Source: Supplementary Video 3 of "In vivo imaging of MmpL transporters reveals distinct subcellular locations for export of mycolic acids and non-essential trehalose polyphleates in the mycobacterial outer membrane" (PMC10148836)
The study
The authors use live fluorescence microscopy of Mycobacterium smegmatis to ask where two plasma-membrane lipid transporters, MmpL3 (exports mycolic acids) and MmpL10 (exports trehalose polyphleate intermediates), are located in growing and dividing cells, compared with Wag31, a protein that regulates cell elongation by acting as a scaffold for cell wall synthesis proteins.

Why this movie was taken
Wag31 serves as the cell cycle marker. The strain is PMM223/pNL10Wag: an mmpL10 deletion mutant carrying a plasmid that expresses MmpL10-mVenus and Wag31-mCherry; native untagged Wag31 is also present. This movie shows only the Wag31-mCherry signal (red), in a single panel; the MmpL10-mVenus channel is in a companion movie. It is a time-lapse of 43 frames; the paper says cells were followed over several cell cycles. Images were taken with a 100x objective. Frame interval and scale are not given, and no clock or scale bar is visible in the frames checked.

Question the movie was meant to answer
Where is Wag31-mCherry in the cells, and does its distribution change as they grow and divide?

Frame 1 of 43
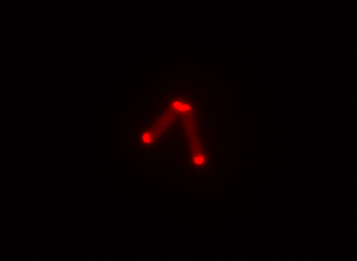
Mycobacterium smegmatis lengthens by adding new envelope near its poles rather than along its sidewalls, and Wag31, its DivIVA homologue, helps to confine that work there. From other studies, Wag31 assembles on the inner face of the membrane, probably favouring strongly curved sites, and supports recruitment of the machinery that makes wall and membrane precursors. The pole inherited from earlier generations usually grows faster than the one made at the last division, and Wag31 also gathers at the septum late in the cycle, so each daughter is born with it at both ends. Here Wag31-mCherry, made alongside native Wag31 in cells whose only MmpL10 is the mVenus fusion, marks growth poles and division sites so that the transporter's position can be read against the cell cycle.

Two rods meet at a sharp angle, each with a dense Wag31 cap at its free end and another at the junction, where the two caps nearly merge. They are probably sisters that have just snapped apart in the V shape typical of mycobacteria, which would make the junction caps their new poles. A faint, even signal fills the cell bodies, consistent with an unassembled pool, and neither cell has a midcell band, so neither appears to be building a septum marked by Wag31. The caps look saturated, so old and new poles cannot be ranked by Wag31 content.

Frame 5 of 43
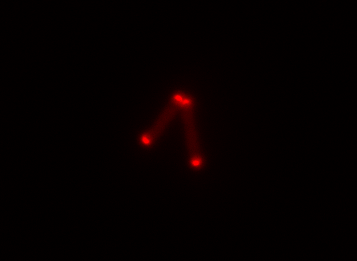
Both cells are elongating while Wag31 stays at their poles, as expected if the scaffold remains at the growing tips. The distance between each cell's two caps rises steadily by about 13–17%, with similar absolute gains in the longer and shorter cell. Wag31 therefore rides outward with the ends rather than being left along the sidewall. The movie has no fixed wall mark, so it cannot show how much each pole contributes.

The touching caps now resolve into two foci, supporting separate poles in adjacent cells rather than one shared septal band. The V also narrows by about 6 degrees, probably because the cells pivot as they lengthen against each other and the substrate.

Caps and cell bodies dim together, the bodies by about a third. Growth of this size would dilute them much less, and dilution would not lower the total signal, which also falls, so mCherry bleaching fits better than dilution or than Wag31 moving off the poles. The longer cell's junction cap now looks weakest, possibly a less loaded new pole, though focus could contribute. Neither cell has a midcell band yet.

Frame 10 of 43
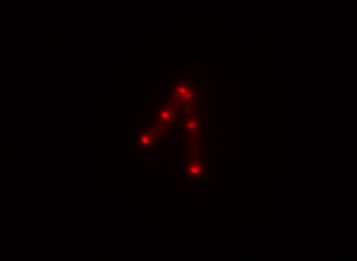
Both cells have now entered division, and each assembles Wag31 at a future septum while keeping its polar caps. The longer cell starts first, with a faint band that strengthens; the shorter starts slightly later but catches up, its band becoming a bright, compact focus. That change fits Wag31 concentrating on a closing septum, though envelope constriction is not resolved. These sites brighten while the cell bodies and caps dim, most of all the longer cell's junction cap, so they reflect real recruitment. The total signal barely changes, falling about 5%, so Wag31 could be moving from the caps or diffuse pool, or new synthesis could be offsetting bleaching.

The shorter cell places its site near the middle. The longer cell's lies about 40% of the way from its junction pole from the moment it appears, so the daughter keeping the free, presumably old pole would be larger, as is common in mycobacteria.

Both cells keep elongating, the shorter by roughly 15% and the longer by roughly 21%. The bands also offer a provisional internal landmark: in the longer cell, the free-pole side seems to gain more length, consistent with faster old-pole growth.

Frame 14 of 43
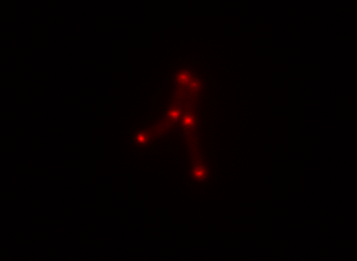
The shorter cell has probably just split its outer wall, as its halves, nearly straight until the final step, suddenly kink by almost 40 degrees at the Wag31 site. Gradual growth would hardly produce such a jump, whereas V-snapping, the rapid mechanical fracture known in mycobacteria, would. Wag31 still forms one unresolved focus there, probably two new poles side by side; neighbour pressure bending an intact septum is an alternative.

The longer cell behaves differently: it bends gradually, then partly straightens as its neighbour kinks, suggesting elastic strain being released. Its septal Wag31 strengthens and condenses, so it is probably still completing division.

Both cells lengthen by about 20–27%, with gains on both sides of each Wag31 site, somewhat larger toward the free pole. The junction sides are therefore growing too, though growth at the septum could contribute. The shorter cell's site had spread back into a crosswise bar, so its earlier compactness was weak evidence of septal closure.

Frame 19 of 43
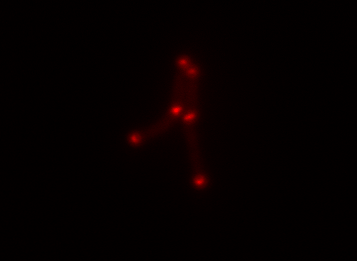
The two cells keep growing on both sides of their Wag31-marked division sites, lengthening by about 22–25%, so polar growth continues through late division. In the shorter cell, the junction side gains at least as much as the curved free-pole side; in the longer cell, the free-pole side gains more, but the proportions stay similar. A general old-pole advantage is therefore less certain than earlier notes suggested.

The shorter cell's kink persists and widens by several degrees while its Wag31 focus brightens. Persistence fits a split outer wall, but the two new poles are still not resolved and the free-pole arm curves, so bending around an intact septum remains possible. The longer cell straightens instead, with no sign of snapping. Its compact focus extends into an oblique bar, perhaps a tilted Wag31 disc or two slightly offset new poles; compactness again proves a poor guide to closure.

The junction-side halves now lie nearly parallel, probably held by close contact as they elongate.

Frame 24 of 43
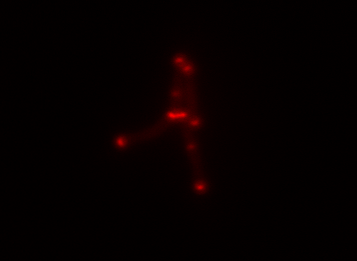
The longer cell has now divided mechanically: its oblique Wag31 bar breaks apart in a single frame step and stays apart. One piece remains at the end of the junction-side daughter, while the other jumps sideways against the shorter cell's division site, in line with the free-pole daughter. The far free pole draws inward at that same step, so the daughters probably slipped past each other when the outer wall gave way, an offset rather than a kink. This favours the earlier reading of the bar as two offset new poles. The enlarged bright bar therefore probably holds three neighbouring poles, not one spreading septum.

Wag31 then begins to gather within two daughters, one from each cell, about 40–45% of the way from their newest poles, repeating the earlier off-centre placement. These are probably the next septal sites. One appears only about three frames after the snap, suggesting that cytoplasmic separation came earlier. The other two daughters have no such site yet, though all four seem to keep elongating.

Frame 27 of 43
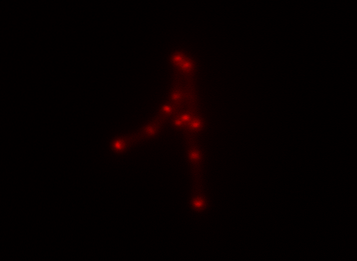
The cluster of Wag31 at the old division sites now separates into three foci, confirming that it held three neighbouring new poles. The shorter cell's daughters are therefore clearly separate: the bar tilts, then in the last step the curved daughter's new pole slips up along its sister's flank. They probably stayed in contact after the earlier kink until growth pushed them past each other, though final wall rupture now remains possible. Which of the other two foci belongs to which daughter is inferred from cell alignment.

The curved daughter also starts a new Wag31 site, faint before the poles part and then clear, about 43% of the way from its newest pole. Three of the four daughters now have such off-centre sites, and the two earlier ones strengthen; only the longer cell's junction-side daughter lacks one. Its sister is further along, so siblings are out of step.

All four daughters elongate by roughly 10–17%. The longer cell's free-pole daughter extends too abruptly in one step for growth alone, so sliding or straightening probably contributes.

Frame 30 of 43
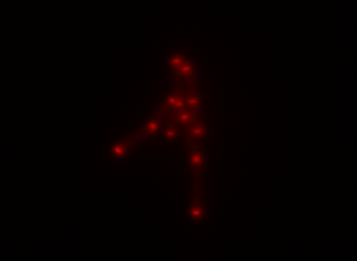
The last daughter, on the junction side of the longer cell, now enters the next division round, so all four have Wag31 at a prospective septum. Its site is barely visible at first, then sharpens into a crosswise bar, about 48% of the way from its newest pole. The other three keep their 42–45% positions as both sides lengthen, consistent with growth at the poles.

The longer cell's free-pole daughter started several frames before this sister, but in the shorter cell the junction-side daughter led. Division order therefore does not follow presumed pole age consistently. The curved daughter's late-starting site brightens and condenses, catching up with its siblings.

The curved daughter also slides, its new pole jumping to beside its sister's septum in one step as its bend relaxes. Its roughly 19% gain therefore probably includes straightening, against 6–13% for the others. The three new poles move farther apart, supporting the earlier assignment: the outermost travels outward with the shorter cell's junction-side daughter.

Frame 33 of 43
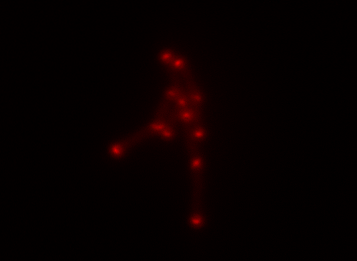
The four daughters continue elongating, by roughly 10–20%, with Wag31 still at poles and septal sites, but division and crowding now change how they lie together. The curved daughter bends progressively at its septum, while Wag31 there widens from a compact focus into an oblique bar. The bar could be a tilted disc or two unresolved new poles, so division is not established. Its new pole advances past its sister's septum as the sister's new pole moves beside the curved daughter's septum, so the two sisters slide along each other. This assignment assumes the cells do not cross.

In the final step, both junction poles swing sideways together. The longer cell's junction-side daughter, nearly straight until then, kinks by about 25 degrees at its septum and its pole-to-pole path lengthens by about 12%, too much for one step of growth; its neighbour bends about 15 degrees further. The shorter cell lengthened just as abruptly when it kinked in the first round, so one wall may have snapped and dragged the other cell along. No new poles have parted, however, and this daughter marked its septum last, so sudden release of growth pressure by buckling is equally plausible. Its septal Wag31 dims at that step, perhaps through tilt or focus rather than loss.

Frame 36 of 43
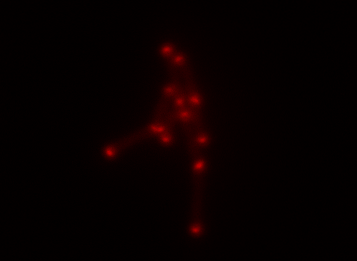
The four daughters keep elongating at similar rates, by about 10–13%, with Wag31 still at every pole and septal site. Both sides of each site lengthen, so the Wag31-marked septa remain off-centre while growth continues through late division.

The longer cell's junction-side daughter steadily relaxes its sudden kink to about half, and its septal Wag31 brightens into an oblique bar. That weakens the wall-snap explanation and favours elastic bending under crowding. The earlier dimming was therefore probably tilt or focus, since recovered, though fresh recruitment may add to the increase. Its neighbour straightens too, consistent with shared stress easing.

The curved daughter instead bends about 10 degrees further at its septum, where the Wag31 bar now shows two clearer peaks. Two adjacent new poles is becoming more likely, but they do not part, and a tilted ring could look the same. The longer cell's free-pole daughter also bends slightly at its bright site. The shorter cell's daughters continue sliding past each other as they grow.

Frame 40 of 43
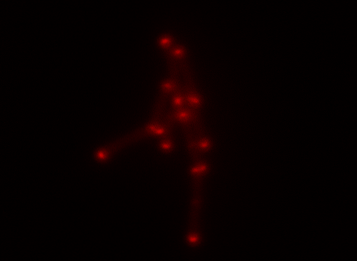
The longer cell's free-pole daughter has probably finished cytoplasmic division and already begun the next round. In the last step, Wag31 gathers faintly partway along each of its halves, about 44–47% of the way from the septum between them, the off-centre placement seen in both earlier rounds. Both sites appear together and need to persist to be certain, but a site in each half argues for two independent compartments.

At that septum, Wag31 broadens steadily from a compact focus into a bar with two peaks, probably two adjacent new poles taking over the scaffold. The halves stay aligned and in contact, so next-round assembly starts before they visibly part. That resembles the shorter cell's daughters, which gained sites before their new poles separated, but not this cell's own birth, when its site came about three frames after the slip. A wall already split is not excluded: M. smegmatis daughters can also separate in line, without a kink, more often when rotation is confined (PMC4999543).

All four daughters elongate by about 7–15%. The curved daughter's paired septal peaks become more unequal and slightly more offset as it bends a few degrees further, while the longer cell's junction-side daughter shows a similar broadening. Neither has separated or marked a new site.

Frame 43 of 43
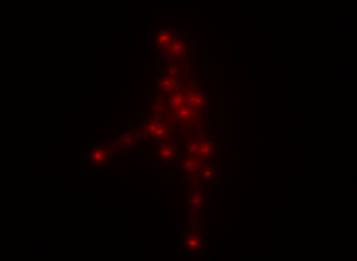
The longer cell's free-pole daughter now separates: its two-peaked septal Wag31 breaks apart in a single frame step, and the new poles slip past each other and stay offset. The next-round sites in its two halves, at about 46–47% of the way from the new poles, persist and brighten, confirming that Wag31 assembly there preceded visible separation by about two frames. The cytoplasm was therefore probably already divided while the outer wall still held.

The same pattern begins elsewhere. The shorter cell's junction-side daughter gains a site in its junction half, then the curved daughter in its outer half, and last, very faintly, in its inner half, although neither septum has visibly parted. The longer cell's junction-side daughter, last to mark its septum before, still has none, so the earlier order repeats, suggesting that timing follows each cell's own birth and growth.

Cells lengthen by roughly 6–10% with polar caps retained. Across the movie, Wag31 stays at growing poles, joins each septum, and passes into the new poles.

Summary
*M. smegmatis* elongates near its poles, and Wag31 is known to scaffold the envelope-building machinery there. In frame 1, two probable sister rods meet in a V, with Wag31 capping all four poles and no septal band. Both elongate with their caps retained, and by frame 10 each has assembled Wag31 at a division site. The shorter cell kinks there by frame 14, but its new poles are clearly apart only by frame 27. The longer cell's septal Wag31 splits in one step at frame 20.

The four daughters keep polar Wag31 and begin new septal sites between about frames 22 and 30, out of step with one another. They then lengthen, bend and slide past each other under crowding. Around frame 40 a third round of sites begins, and at frame 42 the longer cell's free-pole daughter separates. Successive rounds of site assembly are roughly 15–18 frames apart, matching the 17–18 frames in which total cell length doubles; real time is unknown. Total Wag31-mCherry falls by nearly a fifth over the first ten frames, probably from bleaching, then more than doubles by the end, so new synthesis probably outpaces bleaching as the cells multiply.

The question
The movie answers this clearly for location and partly for mechanism. Wag31-mCherry sits mainly at the poles, with a faint pool in the cell body. Its distribution changes with the cycle: poles only (frames 1–6), poles plus a septal site, off-centre in the longer cell and near the middle in the shorter (from frames 7–8), then separate foci that become the daughters' new poles (frames 20–27). New septal sites follow in all four daughters by frame 30, and a third round begins in frames 40–43. Polar caps persist throughout. A companion Wag31 movie of the wild-type strain shows the same sequence, so it does not depend on deleting *mmpL10*.

The movie cannot show whether septal Wag31 comes from poles, the diffuse pool or new synthesis, rank growth at each pole, or locate MmpL10. Native Wag31 is unseen.

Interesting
1. Wag31 marks next-round sites before visible separation (sites at frame 40, separation at frame 42). Probably the cytoplasm divides well before the wall splits, letting daughters start independent cycles. I am fairly confident of the order in one cell. The shorter cell's daughters showed the same order before frame 27, but their wall may have split at the earlier kink. A membrane dye with photobleaching of a cytoplasmic marker would test compartmentation.

2. Division sites mostly lie about 40–48% of the way from the newest pole, in all three rounds. In the longer cell the offset is there when Wag31 first appears and then holds. PBP1a imaging instead suggested accurate midcell placement, with asymmetry from later unequal growth (PMC3438161). Wag31 may simply arrive after unequal growth has occurred, or the site may be fixed off-centre by the envelope or chromosome. Lineages are few and some poles are inferred. An earlier septal marker such as FtsZ, with pulse-labelled wall, would separate these.

3. Separation can appear as a one-step slip (frames 20 and 42), whereas bends may precede it or relax without it. *M. smegmatis* is known to separate within milliseconds, either snapping into a V or staying in line when rotation is resisted (PMC4999543). Wall fracture, contact and crowding probably set the final geometry together. I am moderately sure; bending alone is a poor division marker. Phase contrast with a wall label, comparing isolated and crowded cells, would test this.

